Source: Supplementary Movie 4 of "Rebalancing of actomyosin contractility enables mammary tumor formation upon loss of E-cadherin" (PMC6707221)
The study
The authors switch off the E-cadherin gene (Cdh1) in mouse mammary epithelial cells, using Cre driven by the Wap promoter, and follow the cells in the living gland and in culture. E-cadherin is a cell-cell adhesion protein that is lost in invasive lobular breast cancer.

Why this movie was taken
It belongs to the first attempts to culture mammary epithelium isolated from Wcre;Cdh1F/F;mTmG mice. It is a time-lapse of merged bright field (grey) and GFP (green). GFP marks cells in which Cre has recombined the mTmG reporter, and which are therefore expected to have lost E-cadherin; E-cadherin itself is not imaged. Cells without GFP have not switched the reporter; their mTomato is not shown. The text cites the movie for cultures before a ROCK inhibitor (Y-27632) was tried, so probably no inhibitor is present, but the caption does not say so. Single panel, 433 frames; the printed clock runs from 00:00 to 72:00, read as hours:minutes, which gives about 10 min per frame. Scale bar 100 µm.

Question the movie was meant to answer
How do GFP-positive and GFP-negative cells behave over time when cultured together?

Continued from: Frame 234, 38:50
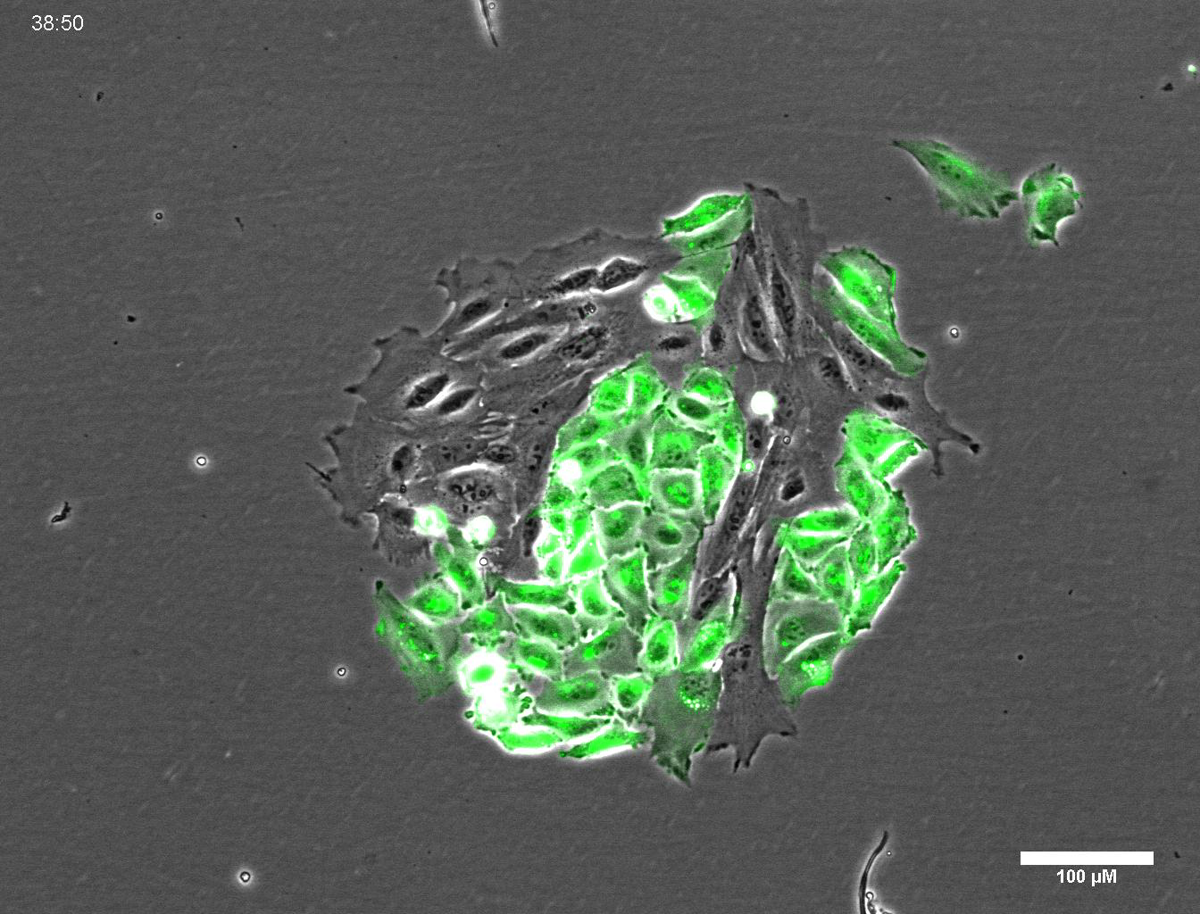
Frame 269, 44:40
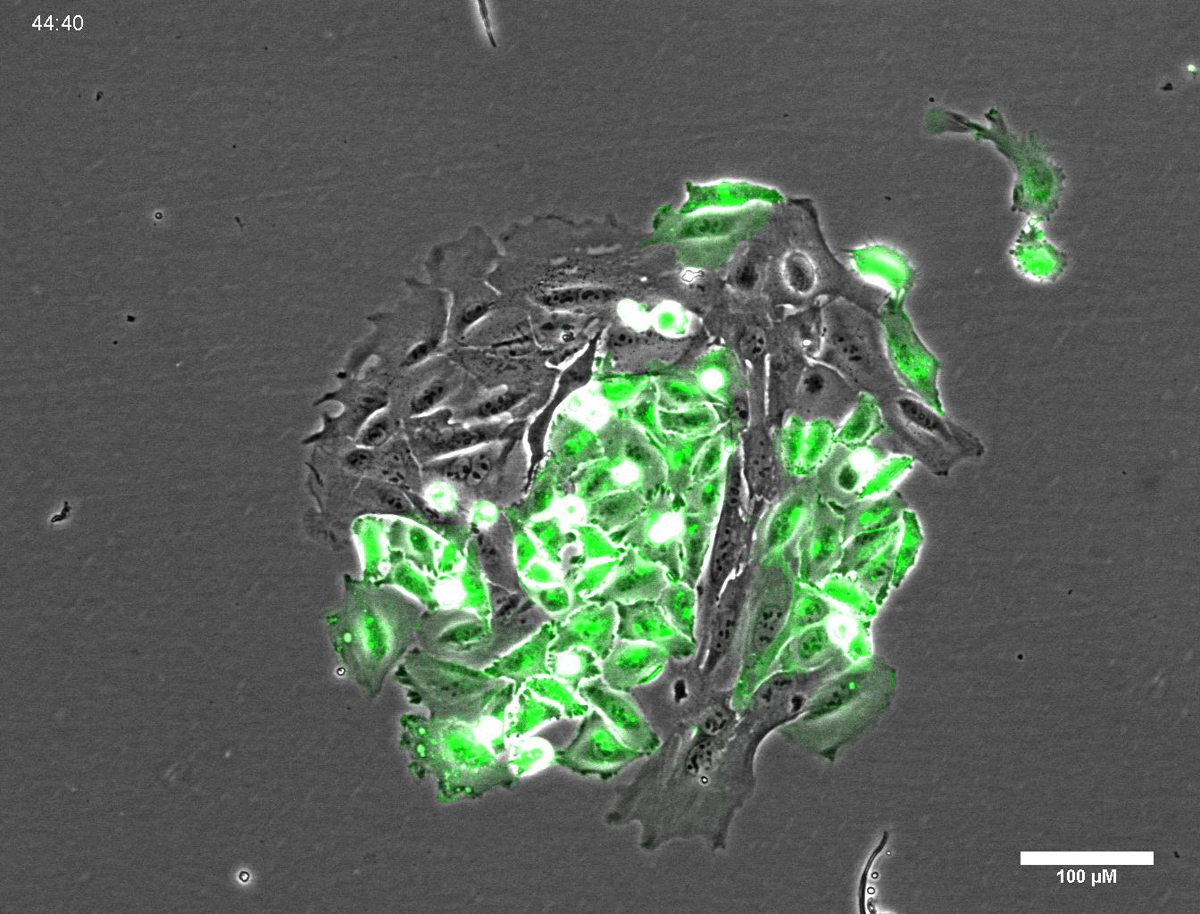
The packed GFP-positive sheets now loosen while a growing number of their cells round up. From about 41:40 the lower group breaks into separate spread cells with ragged edges and open gaps, and a small cluster at lower left becomes isolated. The central patch keeps its outline, but by 44:40 bright round cells dot it.

These are not all mitoses. The two beside the lower-left cluster are the daughters of the cell that rounded at 34:20 and have still not respread; one in the patch and the one at its upper edge have also stayed round for six hours or more. They are probably dead or extruded and held on top. The lower bright cluster had flattened by 39:50, and many current roundings are too recent to judge. Excess contractility could explain both gaps and extrusion, but so could crowding.

GFP-negative cells stay mostly flat. Two in the strip contracted sharply, one at its lower end at 39:30 and one above it at about 40:00, but both had respread by 41:00, and clefts open beside the patch. The isolated daughters have met and remain in contact, so separation was reversible.

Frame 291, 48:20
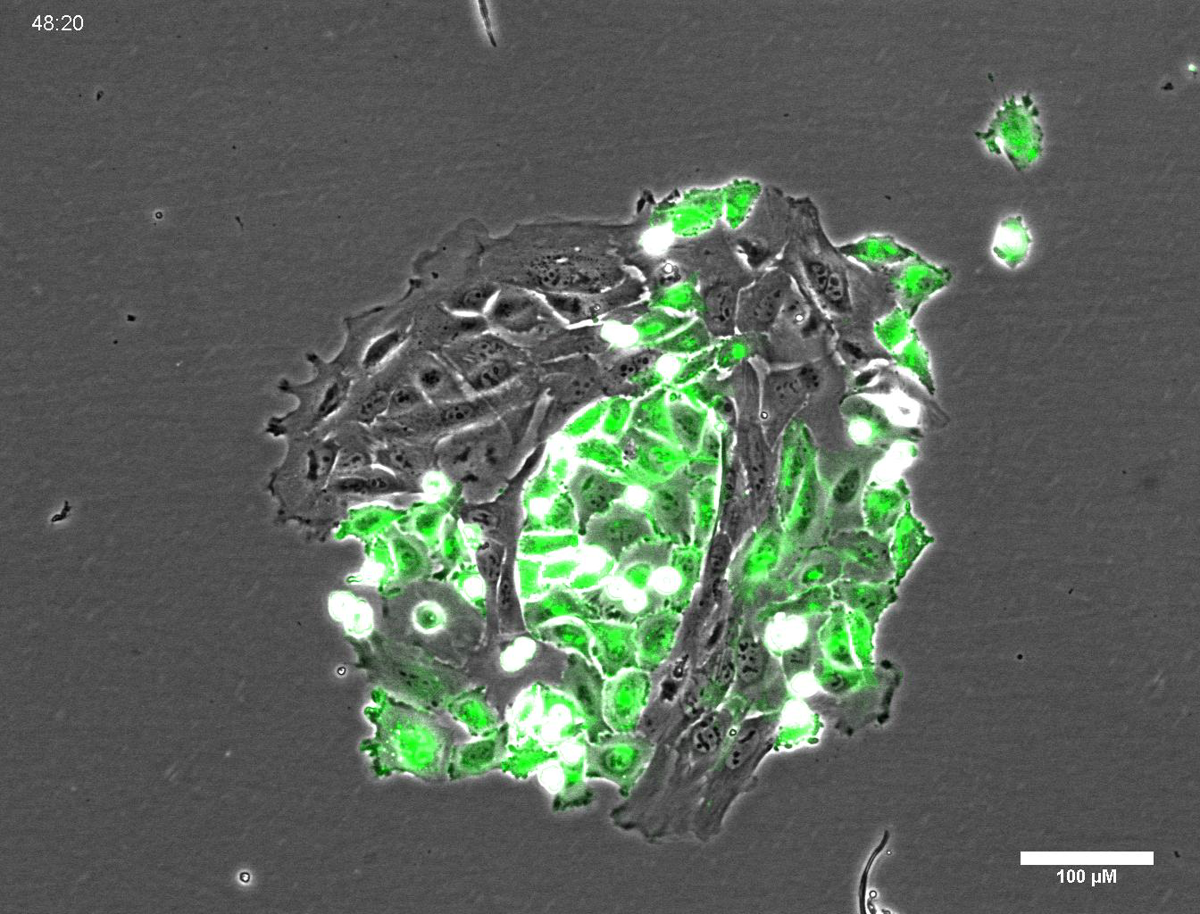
Cell division and contraction are together remodelling the island, and the GFP-positive population is splitting into separate groups without scattering. A rounded cell below the patch at 47:40 is a touching pair by 48:20, which fits cytokinesis, though its brightness hides its genotype. Two GFP-positive cells on the upper-right rim have become about four. At the patch's upper edge, one of two bright cells flattened by 45:20 into what look like paired daughters. GFP-positive cells now form a chain there between GFP-negative ones, so the populations can intermix. On the top rim a GFP-positive cell rounds at 47:50, and by 48:20 a ball sits beside the cell left in its place; it was either born in a division or squeezed out.

Below and left, flat, GFP-poor cytoplasm fills a widening gap between groups, while rounded cells pile up in the lower group. The central patch stays cohesive.

Contraction again is not genotype-specific: a GFP-negative cell on the right rim collapsed after 47:40, and a dim GFP-positive one retracted nearby. The isolated daughters' bodies parted by 45:20, though their lamellipodia kept touching until about 46:40, and both have since shortened, so their contact was only transient.

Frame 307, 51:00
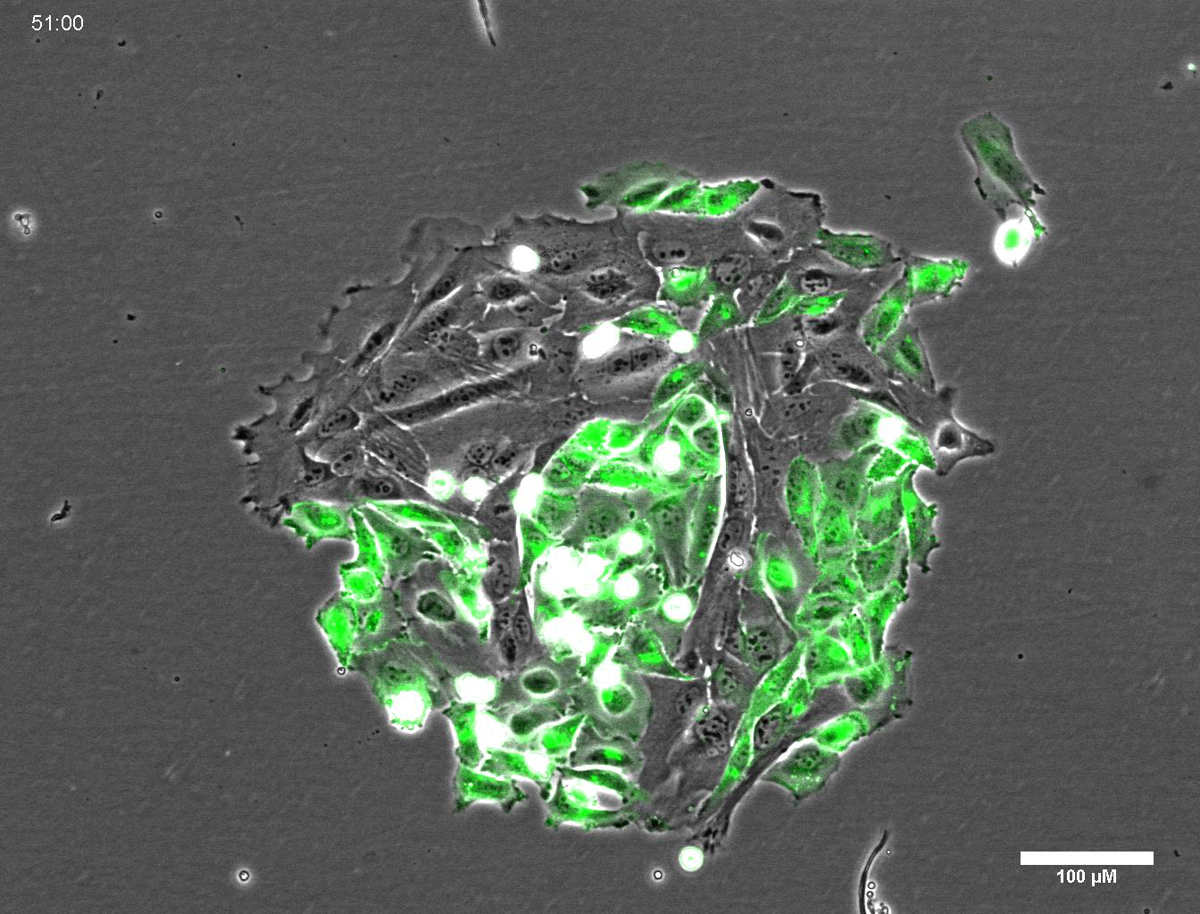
The GFP-positive groups are diverging: the right one adds cells and closes into a sheet, while the central patch thickens and rounds up on its left. Bright cells in the right group have mostly flattened by 51:00, leaving smaller, closely packed GFP-positive cells, which fits division. At the lower-left rim a spread GFP-positive cell rounds by 49:20, is a doublet by 50:00 and has largely spread back by 51:00. In the central patch, upright cells on the left become a crowded cluster of rounded cells from about 49:10. Mitosis, crowding or contraction could explain this, and it is too early to call it death.

The ball that came from the top-rim GFP-positive cell jumps about 90 µm over the GFP-negative sheet between 49:40 and 49:50, then stays put. Crawling could not carry a round cell that far in 10 minutes, so it was only loosely held within two hours of rounding. A free round body also arrives outside the bottom rim at 50:50.

GFP-negative cells contract too, but transiently. Clefts open near the upper right and in the strip around 48:50, then largely close, and the contracted right-rim cell respreads by then. One isolated daughter now stretches past its sister, which has stayed round.

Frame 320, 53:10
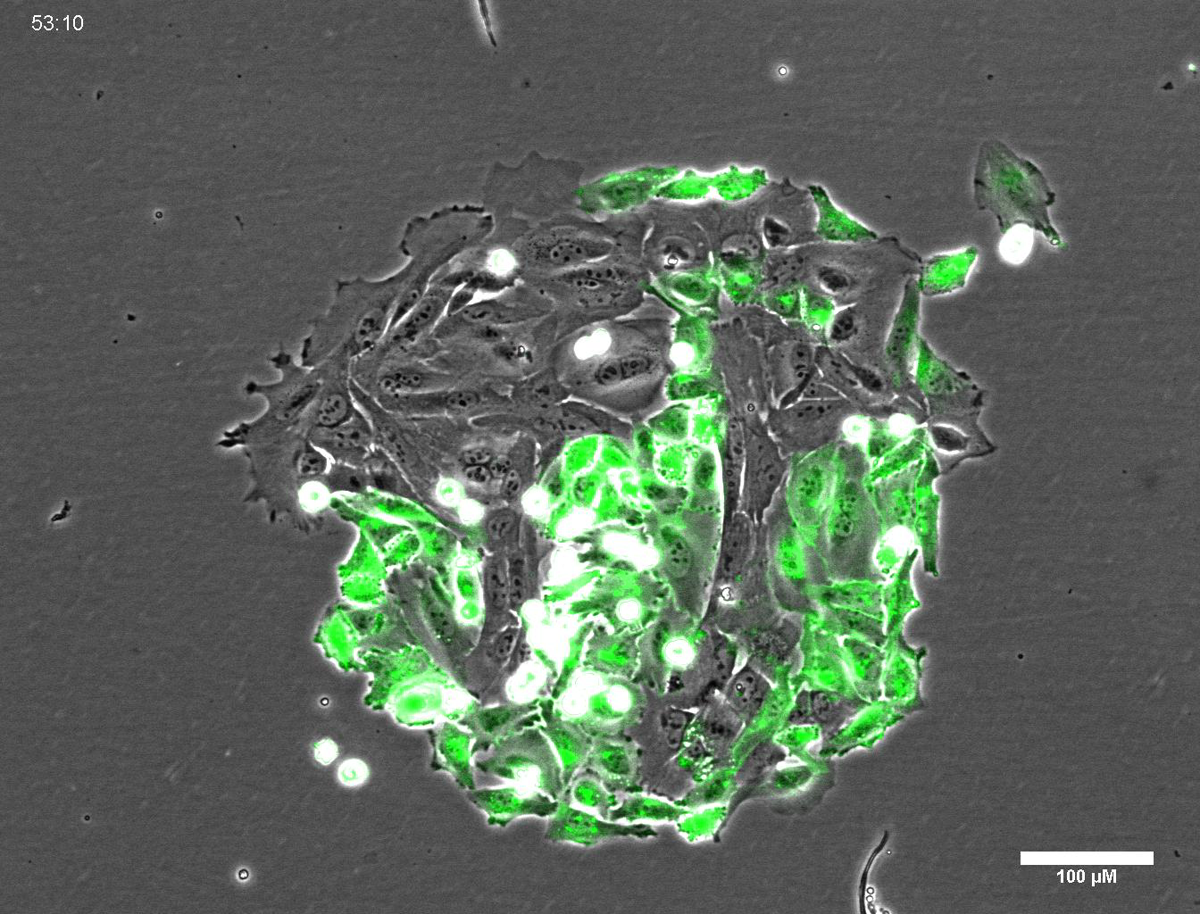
Contraction has abruptly reshaped the island's lower right side. The long, parallel cells there, both GFP-positive and GFP-negative, kept their stretched shape until 52:00. By 52:30 they had recoiled into short, ragged cells, so actomyosin tension probably overcame their adhesion to the substrate or to each other; the right-hand sheet is not stable. GFP specks then appear over the GFP-poor cells beside it. As this GFP is membrane-bound, they may be torn retraction fibres, fragments of a dying cell or engulfed debris.

Rounding still has different outcomes. At the lower left, two rounded bodies lie free outside the rim by 53:10 while a spread GFP-positive cell remains beneath, which supports shedding of extruded cells. The free ball at the bottom rim does the opposite: it reaches the tip of the long cells at 51:30, flattens against the island by 51:50 and proves to be GFP-positive, then helps to bridge the lower and right groups. A detached, round cell can therefore still be alive and reattach. The central patch's left side stays crowded with rounded cells, and the isolated sister still has not respread.

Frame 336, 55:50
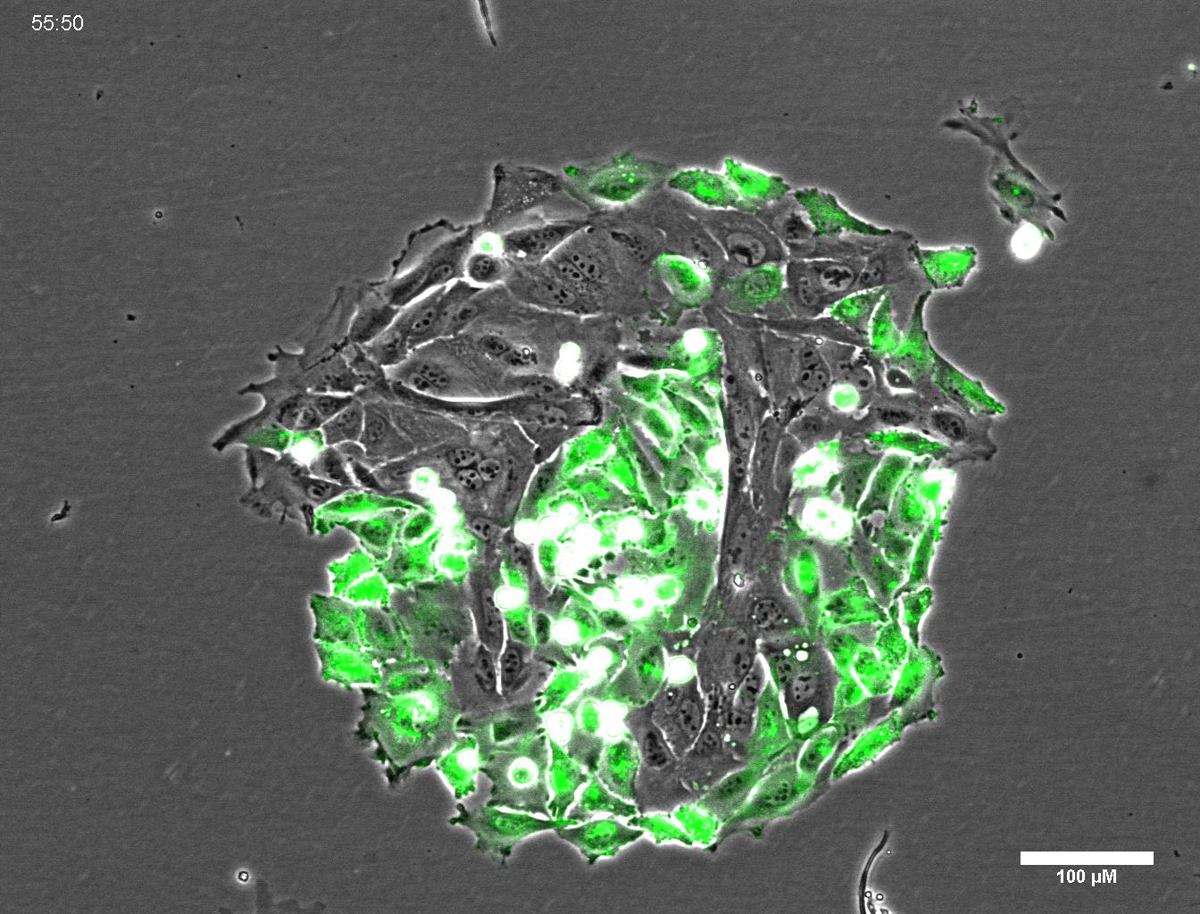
GFP-positive cells keep switching between spreading and sudden contraction, so the island is being rearranged instead of settling. Cells at the top of the central patch spread and align between 53:10 and 54:30, turning a narrow chain into a broad wedge. The large flat GFP-negative cell beside it pulls back by 55:50, so its retreat followed that expansion and did not make room for it.

The right group respread after the earlier recoil, then several of its upper cells rounded and opened gaps between 55:20 and 55:50. Near-simultaneous rounding could be a shared contraction or loss of adhesion, or a cluster of mitoses; their fate should tell. GFP-negative cells at the left also contracted around 54:30, then largely closed up.

GFP specks lie where a ruffling GFP-positive cell had reached under the strip around 53:40 and withdrawn, favouring membrane left by retraction. The two shed cells have floated off. The crowded central mass has partly separated into discrete balls among spread cells, whose fate is still open.

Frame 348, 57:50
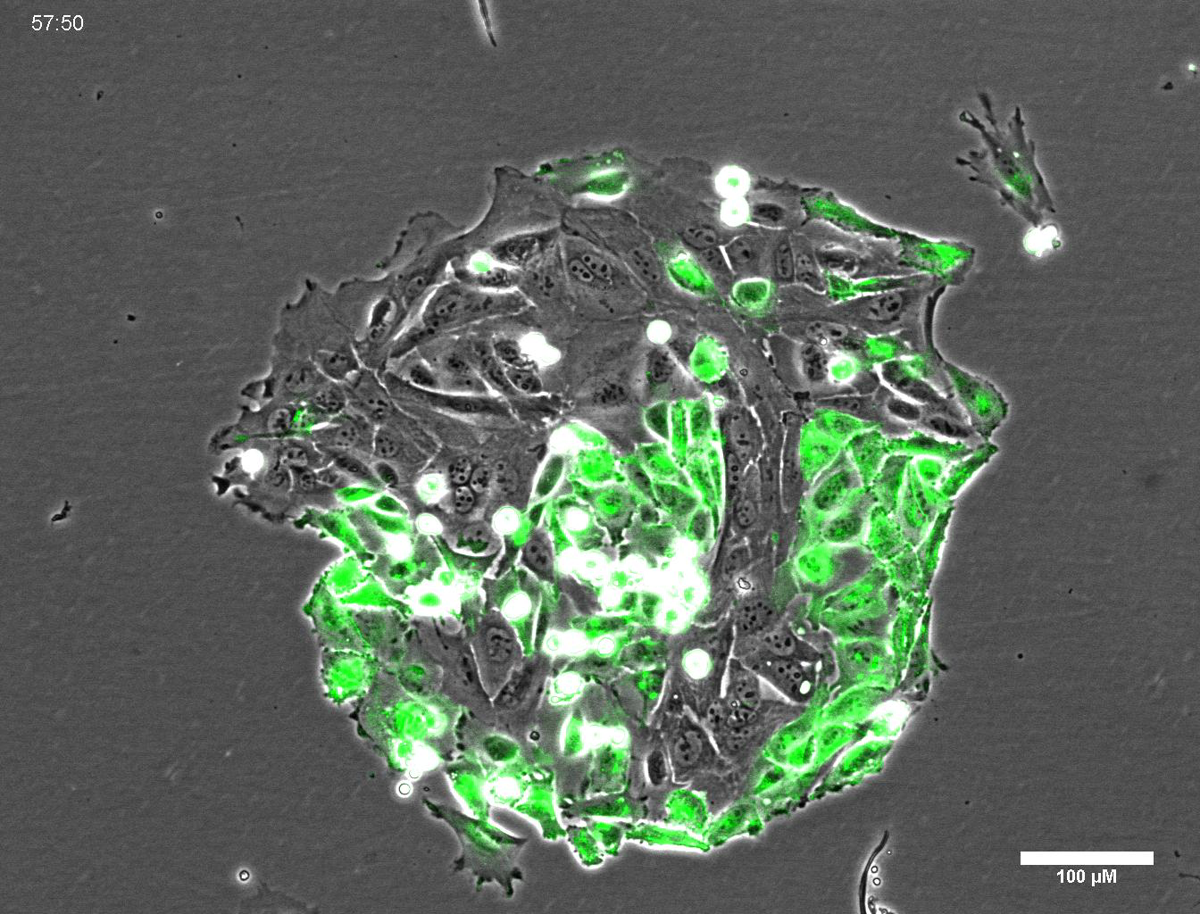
The right-hand GFP-positive group restores its contacts within about an hour: its rounded upper cells flatten and their gaps close by 56:50. They still share straight borders at 57:50. Either reversible contraction or several mitoses could explain such quick recovery; lasting loss of adhesion is unlikely. One clear division occurs at the bottom rim, where a GFP-positive cell rounds at 56:10, is a doublet at 56:20 and has respread as two small cells by 57:10.

The central patch loses the upper wedge it had gained. Its tip narrows and withdraws, leaving a GFP-positive cell above it, while flat GFP-negative cytoplasm occupies the space between them. That boundary therefore moves both ways. Within the patch, the upper left becomes flatter as rounded cells accumulate at the lower right; displacement or new rounding could cause this.

Two neighbouring GFP-positive cells on the top rim round up one after the other at 57:40 and 57:50, too recently to judge. At the bottom rim, another GFP-positive cell stretches outward beyond the sheet, perhaps starting to leave. The isolated round sister turns lobed after hours as a ball, which suggests apoptotic blebbing, while its partner extends branched protrusions.

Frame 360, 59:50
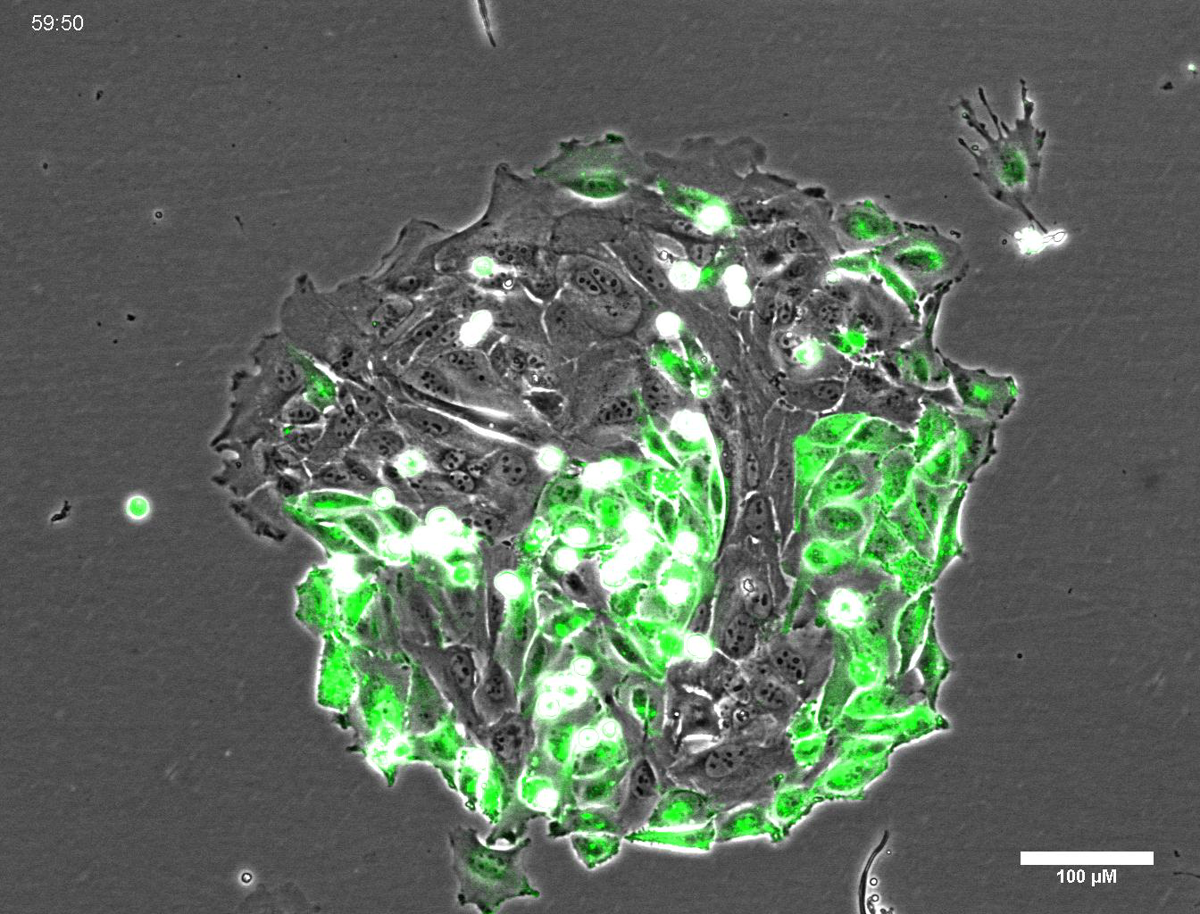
The island is losing GFP-positive cells by two routes. At the left rim, a rounded body with visible GFP slips off between 58:50 and 59:10 and comes to lie free, so at least this shed cell was recombined. At the bottom, the outward-stretching cell has cleared the sheet by 58:30. It leaves spread and apparently alive, but stays beside the rim, so weak cohesion permits separation without much migration.

Rounding remains mixed. Two GFP-positive cells near the top round by 58:50, and one position holds a doublet, which fits division, but none has respread. On the top rim, a spread GFP-positive cell now lies beside one still-round body. The crowded central mass disperses into separate balls, while others gather in the lower-left group.

Contraction again crosses genotypes: a slender GFP-negative cell left of the patch shrinks at 58:50 and respreads within 20 minutes, while gaps open among lower-right neighbours by 59:50. The isolated round sister breaks into more lobes, strengthening the case for death.

